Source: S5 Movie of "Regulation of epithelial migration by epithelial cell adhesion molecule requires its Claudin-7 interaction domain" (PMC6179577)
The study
The authors change the level of the surface glycoprotein EpCAM in MDCK (dog kidney) epithelial cells, or add back normal or mutant EpCAM, and test what this does to cell signalling and to the behaviour of cell sheets facing a gap.

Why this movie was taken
It belongs to the add-back experiments. The line Esh2 is depleted of EpCAM by shRNA; Esh+EY is Esh2 expressing human EpCAM fused to YFP. Cells were plated at confluent density in culture-insert wells; after 24 h the walls were removed, leaving a cell-free gap about 500 µm wide. Phase contrast, 10x objective, single field with a sheet on each side; no fluorescence is shown. Images every 10 min, the first about 30 min after wall removal; 105 frames, so about 17 h. No scale bar or clock is visible. Unsure: the frames carry no labels, so both sheets may be Esh+EY, or one may be Esh2 for comparison.

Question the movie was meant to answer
How do the sheet edges and the gap between them change over time, and do the two sides behave alike?

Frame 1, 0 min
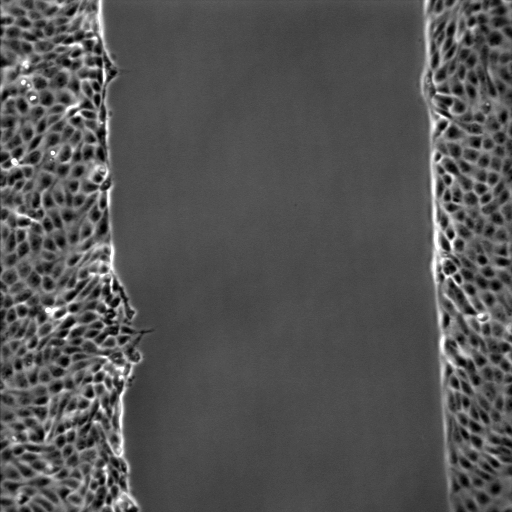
Two MDCK kidney-epithelial sheets face a strip of bare substrate, and each still holds the packed state it had behind the insert wall. MDCK cells normally bind their neighbours through E-cadherin adherens junctions and tight junctions, grip the substrate through integrins, and balance actomyosin tension against Rac- and Arp2/3-driven protrusion. In other MDCK experiments, a newly freed edge extends lamellipodia, some edge cells become leaders, and pulling forces pass back through junctions so that rows behind move too. EpCAM sits on the lateral membranes, where it associates with claudins and, in other systems, restrains PKC signalling and myosin contractility. Putting EpCAM-YFP back into depleted cells therefore tests whether its level sets how the sheet advances.

About 30 min after release, both sheets are confluent, with small polygonal cells and few visible gaps between them. Most edge cells lie along the former wall without broad lamellipodia, and their bright phase rim suggests a thick margin that has not yet spread. One sheet has a smooth margin; the other is more ragged, with a few cells jutting out and extending thin processes. These may be early protrusions or damage and uneven seeding from wall removal, so they do not yet show that the genotypes differ.

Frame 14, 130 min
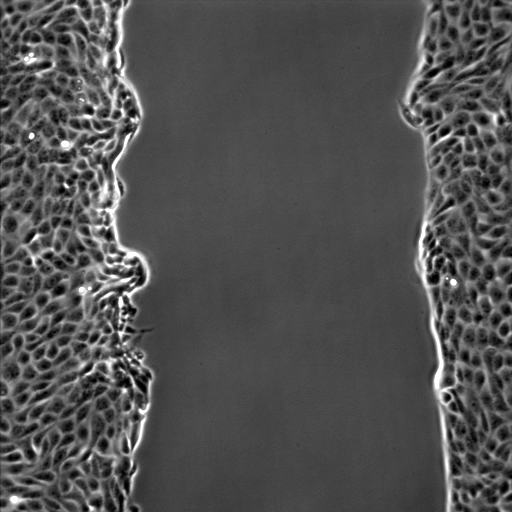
The raggeder sheet is already flowing toward the gap in bulk, and its rear outruns its edge. Assuming a 500 µm gap, cells and debris far behind its upper margin shift about 70 µm gapward, moving from the first frames on, while that margin gains only about 33 µm on average. Inflow therefore packs cells against a slower front, which advances as three rounded bulges of small cells, the foremost gaining about 55 µm. Active crawling by rear rows explains this better than towing by leaders; in other MDCK sheets, traction and stress likewise rise behind a future leader before it appears (PMC6110746). The concave margin between bulges could be a contractile actomyosin cable, though phase contrast cannot show one.

The smoother sheet's cells move almost as fast but less directly outward: in its middle and lower half they go 25-50 µm gapward and often as far along the margin, toward the upper end. A cusp gains about 45 µm behind a thin crescent, probably a lamellipodium, with elongated cells aligned behind it; most of the edge gains under 20 µm.

The thin process on the ragged edge stays in place as living cells shift around it, so it is more likely residue than a protrusion. Genotype remains unassigned.

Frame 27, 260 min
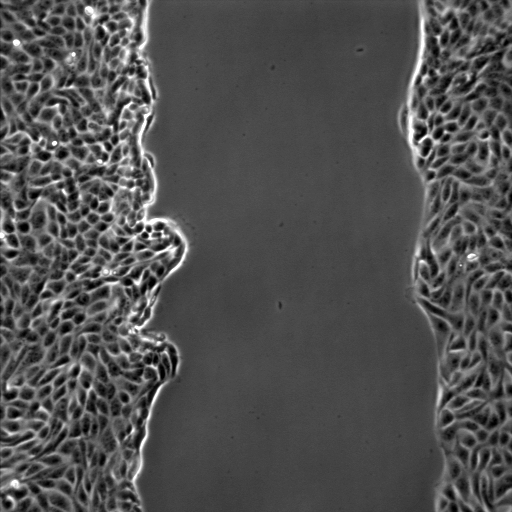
The cells of both sheets keep moving at similar speeds, about 20-25 µm/h, but in different directions: the raggeder sheet flows bodily into the gap, while much of the smoother one slides along its own margin and away from it. In the ragged sheet, rows far behind the edge move about 40-55 µm gapward, as much as most of the margin gains. The middle bulge grows by roughly 60 µm into a blunt lobe, with elongated followers angled toward its tip. A second lobe forms beside the old thin process, which the cells overrun, supporting residue. Recessed stretches next to the upper bulge catch up and level it.

In the smoother sheet's lower half, cells move about 20-35 µm away from the gap and 30-85 µm along the sheet toward its upper end, while their edge holds its place. The cells between are probably stretched, which fits the fading rim and broadening edge cells better than lamellipodial spreading alone. The cusp stalls, leaving a thin crescent in front of cells that are now compact, so that leader-like stretch was transient. Another small bulge rises and then flattens. Differing EpCAM levels could explain this contrast in direction, but so could density or edge damage.

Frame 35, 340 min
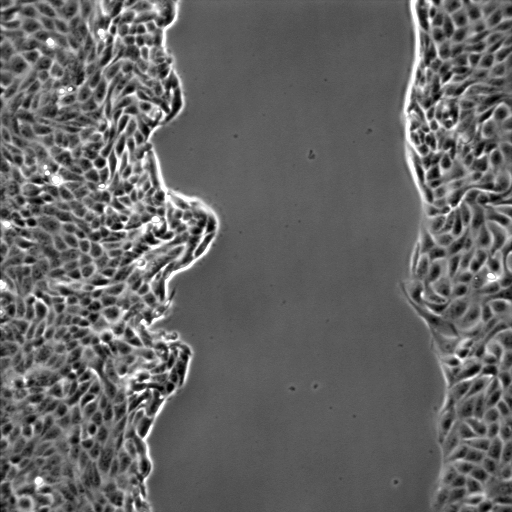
The raggeder sheet keeps advancing as multicellular lobes, but the flow feeding them is no longer uniformly gapward. The middle lobe gains roughly 55 µm at a near-constant pace and tilts toward the upper margin. A third lobe builds on the upper stretch that had levelled, so that levelling was temporary. Debris near the upper end and level with the middle lobe moves 30-55 µm gapward. Between them, cells and debris far behind the notch turn and travel 30-55 µm along the sheet toward the middle lobe, some drifting 5-25 µm away from the gap, as in a swirl. Elongated cells arch behind the upper lobe, as expected if junctions bend the tissue between these streams. The notch gains much less and its margin becomes straight and sharply rimmed, as if stretched between the lobes; a tensed actomyosin cable is plausible but unseen. The lower lobe gains only about 20 µm.

The smoother sheet still circulates: its upper cells slide 25-55 µm down along the margin, while lower ones move 10-35 µm away from the gap, a bright particle among them. It loses its thin crescent, leaving small, crowded cells behind a smooth margin. Farther down, one pointed, flattened edge stretch gains under 20 µm. Genotype remains unassigned.

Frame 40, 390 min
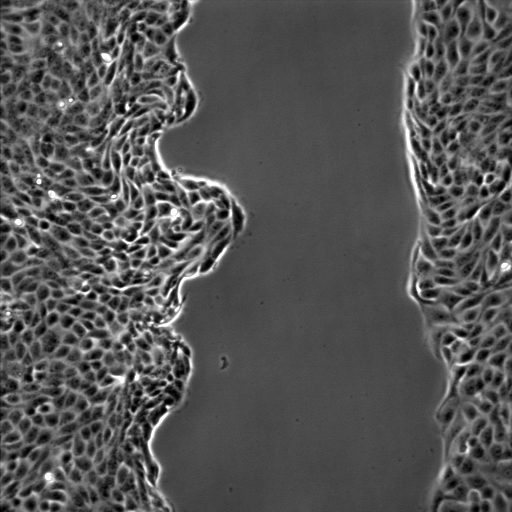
The raggeder sheet still advances, fed by a curved flow. Its middle lobe gains roughly 40 µm at a steady pace while widening. The bright rim fades at its tip around an elongated front cell, probably as a lamellipodium flattens there. The upper lobe gains about half as much, while the lower one stalls. The notch between upper and middle lobes barely advances and bends from straight to concave, which fits a contractile or stretched margin resisting pull from both sides. Behind it, elongated cells curve toward the middle lobe. A particle in that lobe moves gapward, but deep ones behind the notch still drift back and along the sheet.

In the smoother sheet, two streams run along the margin and collide: cells of the upper half slide about 30 µm downward and those of the lower half about 25-30 µm upward, while the edge itself hardly moves. They meet behind the pointed stretch, where cells flatten into narrow rows lying across the margin, as expected from squeezing along it. The pointed stretch holds until about 380 min, then abruptly retracts and rounds, probably losing adhesion. Crowded upper edge cells elongate along the margin, consistent with this sliding.

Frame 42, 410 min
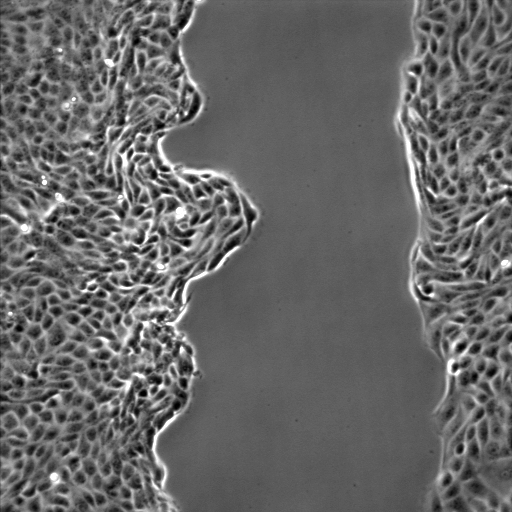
The raggeder sheet moves as a nearly coherent mass: most of its margin, recessed stretches included, gains roughly 5-10 µm, and debris far behind its middle and lower parts shifts gapward by about as much. Only the rear of the upper part lags, still moving more along the sheet than outward. Deep rows are therefore migrating too, either pulled through junctions or crawling on their own. The middle lobe goes about twice as fast, and a particle at its lower base moves quickly toward the tip along with elongated flank cells, so feeding is now strongest from that side. Its blunt tip sharpens around one triangular, flattened cell, resembling a leader.

The smoother sheet's two streams still run toward each other along the margin at about 10 µm in 20 min, so its cells are moving but not outward. Where they meet, cells stretch perpendicular to the margin without advancing it, probably because they are squeezed between the streams. One small upper bulge gains about 10 µm. A nearby edge cell rounds up brightly, through mitosis or lost adhesion.

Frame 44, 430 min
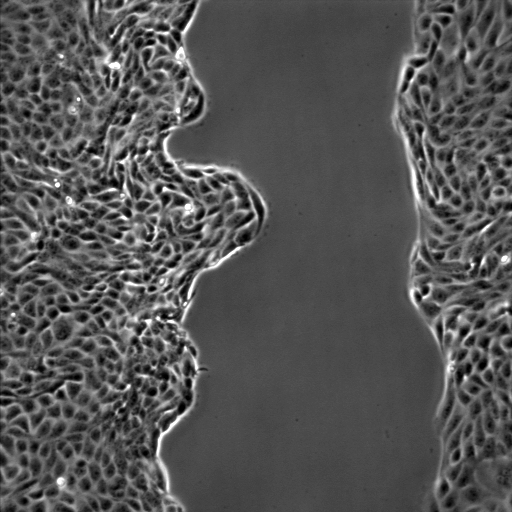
The raggeder sheet keeps flowing into the gap, now with its rear moving at least as fast as its front. The middle lobe gains roughly 15 µm, while particles far behind it move gapward by 15-20 µm; those above and below move about 10 µm. Directed crawling or pushing by rear cells could therefore contribute, as pull from the tip alone would not easily explain this. The triangular tip cell gives way to a crescent-shaped cell along a blunt margin, so the leader I suggested was transient and the lobe advances without it. The upper and lower lobes nearly stall, while the notches beside them gain about 7-10 µm. A tensed margin there may resist advance, but does not stop it.

The smoother sheet gains almost nothing and withdraws by perhaps 10-15 µm along one lower flattened stretch, probably through lost adhesion or contraction. Its rounded edge cell is gone by 420 min; without clear daughters, re-spreading, division or detachment remain possible.

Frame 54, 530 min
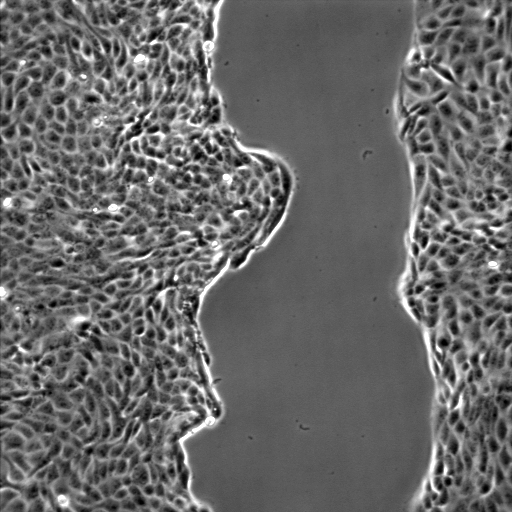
The raggeder sheet closes the cleft between its upper and middle lobes by shearing sideways as well as advancing. The middle lobe gains about 50 µm gapward and swings 35-45 µm toward the upper lobe. The cleft narrows steadily until about 510 min, and by 530 min the flanks form one continuous margin. That margin now lies two to three times as far ahead of the old notch as the tip has moved, so any actomyosin cable there was overcome, or helped draw the edges together. The elongated cells arching behind it become shorter and more polygonal, probably because stretch is relieved. Particles behind this lobe move about 60-70 µm, outpacing its tip, and its cells look small and tightly packed, again favouring active rear migration and compression. Farther down, the lower lobe sharpens into a beak. A thin process travels with the edge; if it is the earlier one, it is no longer fixed to the substrate.

The smoother sheet splits into opposite flows. In its lower half, cells begin moving outward by about 25-35 µm and downward, and the edge gains about 20 µm. In its upper half, cells withdraw by 20-55 µm while their edge stays put, so they broaden and briefly form a rosette, probably because the tissue there is being stretched.

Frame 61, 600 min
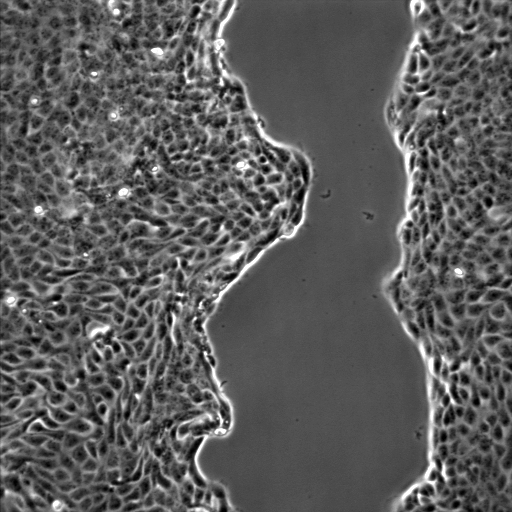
The smoother sheet's outward flow now strengthens and spreads from its lower half to its middle and upper parts: a particle deep in the middle drifts steadily gapward by roughly 55-60 µm, and its upper cells stop withdrawing and turn outward too. Its front converts little of this into advance, however. One mid-edge bulge gains about 25 µm and a new one at the lower end about 30-45 µm, helped by cells streaming 40-50 µm down along the sheet, while the margin between them nearly holds. Cells behind the margin look smaller and more crowded, and the earlier rosette is gone, so inflow probably compresses them against a resistant edge.

In the raggeder sheet, the middle lobe gains about 30 µm, but its upper flank, where the cleft closed, gains more and becomes a ramp. Particles behind move 20-55 µm, again favouring active rear migration. Cells in the lobe settle into compact cobblestones, while those behind lose sharp outlines, perhaps by crowding or doming. The notch beneath the lobe and the beak gain about 10-25 µm as cells behind them stream down along the sheet. Both sheets now share bulk flow, differing mainly in front advance.

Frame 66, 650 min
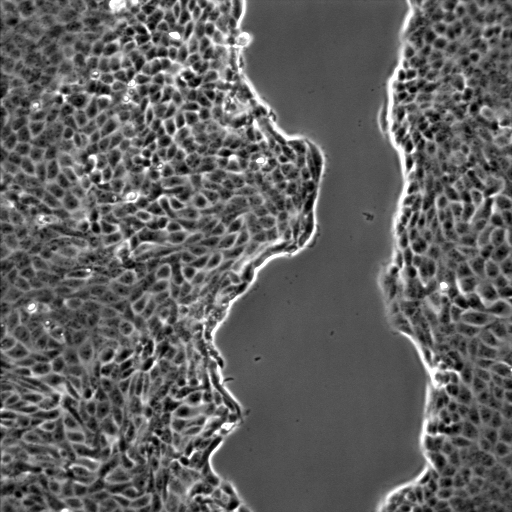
The raggeder sheet now flows by fanning out and stretching rather than compressing toward its front. The middle lobe gains about 20-25 µm at its tip and more on its lower shoulder, so its front becomes broad and steep. A particle inside the lobe moves roughly 30 µm gapward, but two behind it only 10-15 µm, while one above slides up along the sheet as well as outward and those lower down drift the other way. The rear-faster-than-front pattern I stressed at 530-600 min has therefore reversed here, weakening the idea of sustained pushing from behind. Crowded cells behind the upper flank regain sharp polygonal outlines from about 620-640 min, probably because divergent flow relieves their packing.

The smoother sheet also advances more evenly. Its mid-edge bulge spreads downward behind a thin skirt, probably lamellipodial, gaining up to 25-30 µm there; its upper end gains about 20 µm and its lower bulge about 30 µm. A particle behind keeps pace, so inflow now yields more front advance, although the straight margins between the bulges still lag.

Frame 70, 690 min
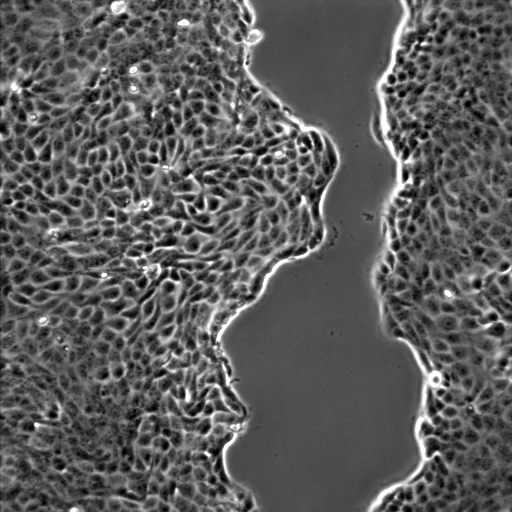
The raggeder sheet still fans out, and cells feeding its middle lobe now stretch into a stream toward the upper front. A particle near the tip moves about 35 µm while one farther back moves only about 10 µm, and cells between them elongate, so front pull through junctions again fits better than rear pushing. The tip gains about 30 µm and the lower corner about 20 µm. The margin between them lags and turns concave, perhaps under tension, with spindle-shaped cells lying along it. Behind the stream, cells converge on a bright particle from about 670 min, possibly closing around an extruded cell. The notch beneath the beak gains about 25 µm, more than the beak, and cells there become shorter.

The smoother sheet's upper bulge and straight mid-edge gain about 20-25 µm, but its lower recess stays pinned. The thin skirt regains a bright rim, probably thickening. The particle behind it now drifts slightly rearward and along the sheet, so the inflow I described has stopped there and local spreading may drive the edge.

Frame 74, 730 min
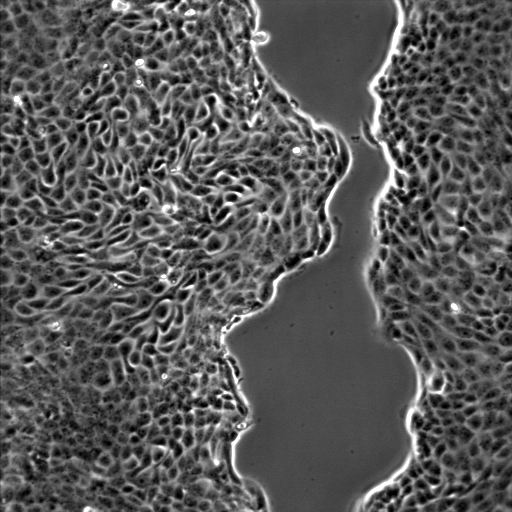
The raggeder sheet still drives its middle lobe forward, but its interior now outruns its front and shears around a slow spot. The tip gains about 20-25 µm, while the particle just behind it moves about 30 µm and one farther back, in the lower feeding stream, steadily covers nearly 40 µm. A neighbouring particle where cells still converge moves only about 15 µm. The simple front-pull reading at 690 min was therefore too narrow; active crawling in the rear probably contributes too. Elongated cells arch past the slow spot, as expected if junctions hold while neighbours move at different speeds. The concave margin advances without flattening, and the beak nearly stalls.

The smoother sheet moves more evenly, gaining roughly 10-20 µm along most of its margin except its pinned recess. Its deep particle still drifts rearward and along the sheet, favouring local edge spreading. A rounded edge cell dims and appears to re-spread. The fronts remain separate: the main margins are still about 50 µm apart at the lobe, but a thin crescent ahead of the smoother margin, probably a flat cell extension, narrows the distance to about 30 µm.

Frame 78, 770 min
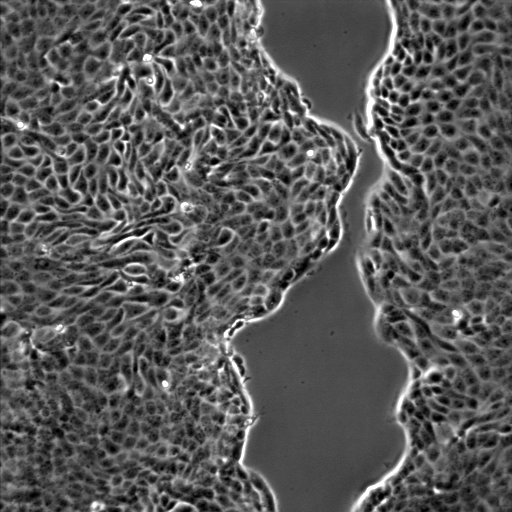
The two fronts are converging, so the narrowest gap is now perhaps 20-35 µm, but I see no contact that would trigger junction formation. The raggeder sheet is straightening its broad lobe: the concave margin gains about 20-25 µm while the tip and lower corner gain about 15, and the upper flank advances most, by about 30-35. Any tension along that concave margin could now be helping to level it. Particles behind the tip move about 25-30 µm, so the interior still outruns the front, and stretched streams behind the lobe fit continuing active migration there. Cells in the lobe remain compact cobblestones. The small spike at the tip is debris it met around 740 min, not a protrusion. The beak holds.

The smoother sheet gains roughly 10-20 µm along most of its margin, and the recess I called pinned now bulges outward, with elongated cells aligned behind it. Its deep particle still drifts slightly rearward and along the sheet, so edge spreading probably drives this advance.

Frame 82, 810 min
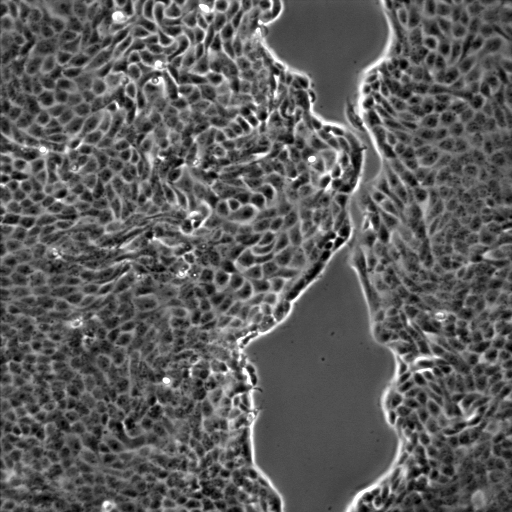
The raggeder sheet is packing cells into its middle lobe as the lobe slows. The tip gains under 10 µm and the particle just behind it barely moves gapward, while deep particles advance roughly 20-40 µm. Rear migration or pushing therefore again outpaces the front. Stretched cells in the lower rear stream shorten, a row of narrow cells stacks up behind the upper flank, and cells near the tip become sharply outlined, all consistent with compression. The lower corner gains about 15-20 µm and the beak about 25, while a new bulge appears at the sheet's upper end.

The smoother sheet bridges most of the remaining distance with a broad, flat extension whose bright rim has faded, probably a lamellipodium, which by about 810 min seems to reach the lobe between its tip and lower corner. First contact is therefore probably made by this thin sheet, though phase contrast cannot show whether cells have joined. Its lower half also moves in bulk: the deep particle reverses its rearward drift and travels outward by 25-30 µm, and the edge gains 10-25 µm. Its upper cells instead slide about 20-35 µm along the margin toward the contact zone and elongate. Contact could now contribute to the lobe's slowing, but packing began before it.

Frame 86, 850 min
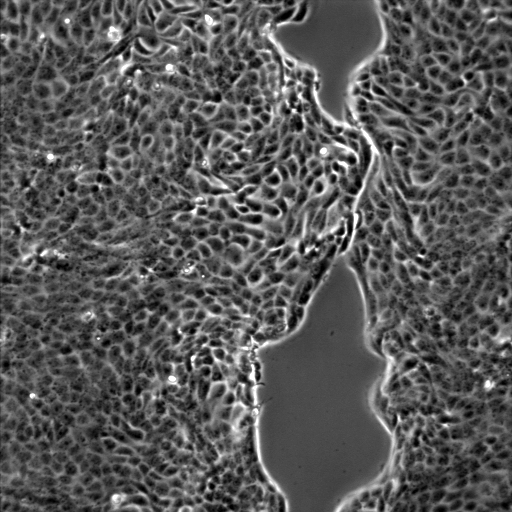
The fronts now meet, splitting the strip into two open pockets. The raggeder sheet's upper flank reaches the smoother sheet by about 830 min, and its lower corner closes at about the same time. A narrow wedge of bare substrate remains between them, then shrinks to a bright seam by 850 min. That seam shows margins abutting, but not whether E-cadherin junctions have formed.

Contact does not immediately stop the raggeder sheet: a particle behind the tip moves about 20 µm gapward and also upward, while deeper ones move 10-20 µm. From 830 min, cells near the lower corner stretch nearly parallel to the seam, probably because opposing tissue redirects the inflow into shear. Cells behind the lobe stay crowded.

The smoother sheet divides at the contact. Deep in its upper half, cells move 10-30 µm away from the seam and down along the sheet, with elongated cells fanning back from the contact point, so that tissue yields or circulates there. Its lower half flows outward by about 20-25 µm, and one stretch of edge gains 25-30 µm behind a new thin skirt, probably lamellipodial. The upper bulge still gains about 20 µm, and the raggeder sheet's beak region about 15 µm.

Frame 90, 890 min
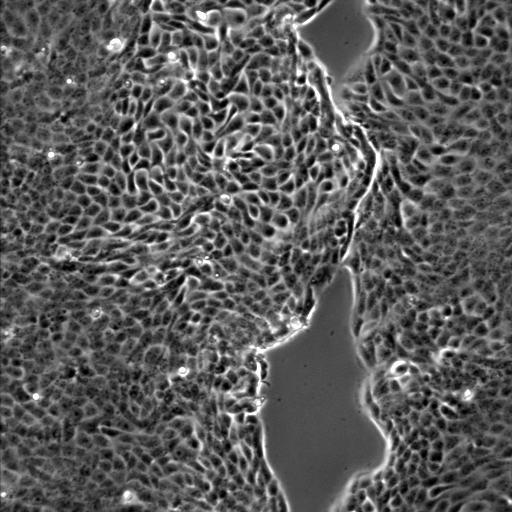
The joined seam now acts as a barrier that the raggeder sheet keeps packing cells against. The seam shifts by under 10 µm, and the particle just behind it moves about 20 µm, but particles farther back move roughly 35-45 µm. Compact, sharply outlined cells spread rearward through the lobe, consistent with crowding and thickening. Elongated streams still feed it from below, so the rear probably keeps crawling after the front meets resistance. Farther up, one particle slides along the sheet toward the upper end while a deeper one moves the opposite way, suggesting swirling of blocked flow. The smoother sheet's upper rear also still recedes by about 15-20 µm and slides downward.

The seam lengthens like a zipper by about 60-70 µm into the upper pocket, where the raggeder sheet's upper bulge gains about 45 µm, but by only about 15 µm into the lower one. There the smoother sheet gains more, roughly 15-30 µm, filling its notch as cells behind flow outward by 15-25 µm and one bright particle by about 35 µm. A cell or cluster behind that notch turns bright and ring-like, perhaps rounding or extruding. Junction formation remains unseen.

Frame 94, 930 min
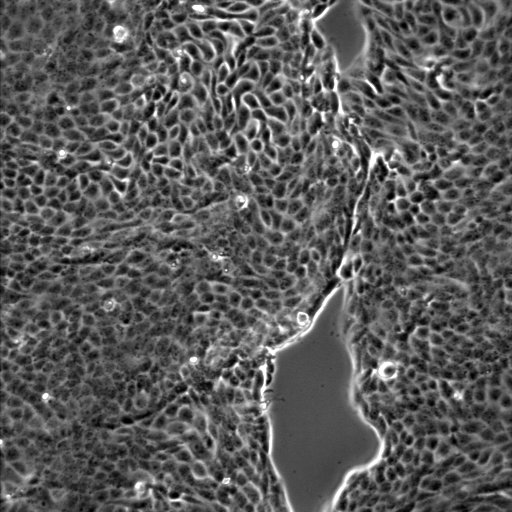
The raggeder sheet keeps flowing toward a front that can barely move, and the cells feeding the lobe are changing shape. The particle behind the tip is nearly stationary, while deeper ones move about 20-40 µm, so rear migration persists despite contact. From about 910 min, the elongated stream below the lobe shortens and its cells lose their sharp outlines, probably as stretch relaxes and crowding makes the cell layer's surface more even. This spreading low-contrast state does not fit my view that sharp outlines alone mark compression.

The smoother sheet's cells beside the lower seam turn from stretched to compact, perhaps squeezed from both sides. The upper seam straightens and becomes patchy, as expected if margins merge, though junctions remain unseen.

Both pockets shrink. The seam zips about 25 µm into the upper pocket and 35 µm into the lower one. There, the smoother margin gains about 10-25 µm and the raggeder one 5-20 µm, so both now contribute to closure. The ring-like body travels with the smoother sheet and becomes rounder, favouring an extruded or rounded cell.

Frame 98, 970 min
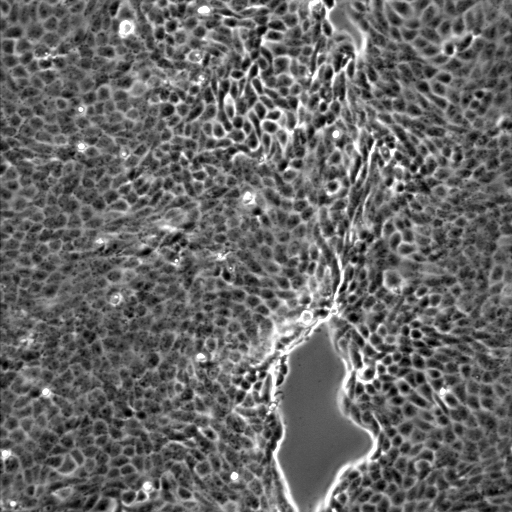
The sheets are merging along their seam and continuing to zip the pockets shut. The bright boundary breaks up from about 940-950 min, and narrow cells now lie parallel to it where it was sharpest. The margins have probably drawn level and become one layer, with blocked inflow redirected along the seam, though junctions remain unseen. The particle behind the tip moves only along the seam, about 15-20 µm, while deep ones still move roughly 10-35 µm gapward, so rear migration persists.

The lower pocket's apex closes by about 60 µm, fastest between 940 and 960 min, as both margins converge. The upper pocket narrows mainly because the raggeder sheet advances about 25 µm.

The smoother sheet's particle and ring-like body move about 25-35 µm outward, while its edge gains only 10-20 µm. Its cells there become sharply outlined cobblestones, consistent with compression behind a slower margin. The body opens into a crescent beside the edge, leaving extrusion uncertain.

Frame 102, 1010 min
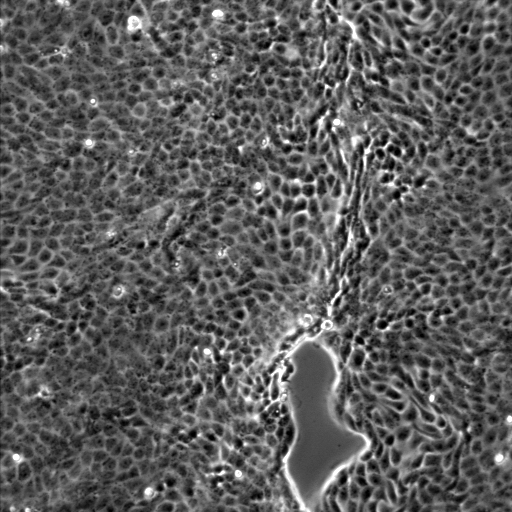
The sheets now close the upper pocket within the field, and the cells that fed it relax. Its margins meet by about 990-1000 min, leaving a bright seam. Over the same period, the raggeder sheet's stretched upper cells become compact cobblestones, as expected if pull toward open substrate is lost and neighbours crowd in. Its deep particles move only about 5-20 µm gapward, many also drifting up along the seam, so rear migration is slowing and being redirected. Narrow cells still line the middle seam, whose bright boundary keeps fragmenting.

The lower pocket narrows from both sides by roughly 10-20 µm each, and its lower end almost closes. Its apex recedes only about 25 µm, less than half as fast as before, and changes from pointed to rounded, so closure may now rely more on its flanks or on contraction of an actomyosin cable, though none is visible.

The smoother sheet now flows toward the seam along its whole length, by about 10-25 µm. Its particle keeps pace with its edge at about 20 µm, and cells there stretch and fan toward the pocket, relieving the compression I described. The crescent becomes the border of a broad, dark cell within the sheet, making extrusion less likely than rounding and re-spreading.

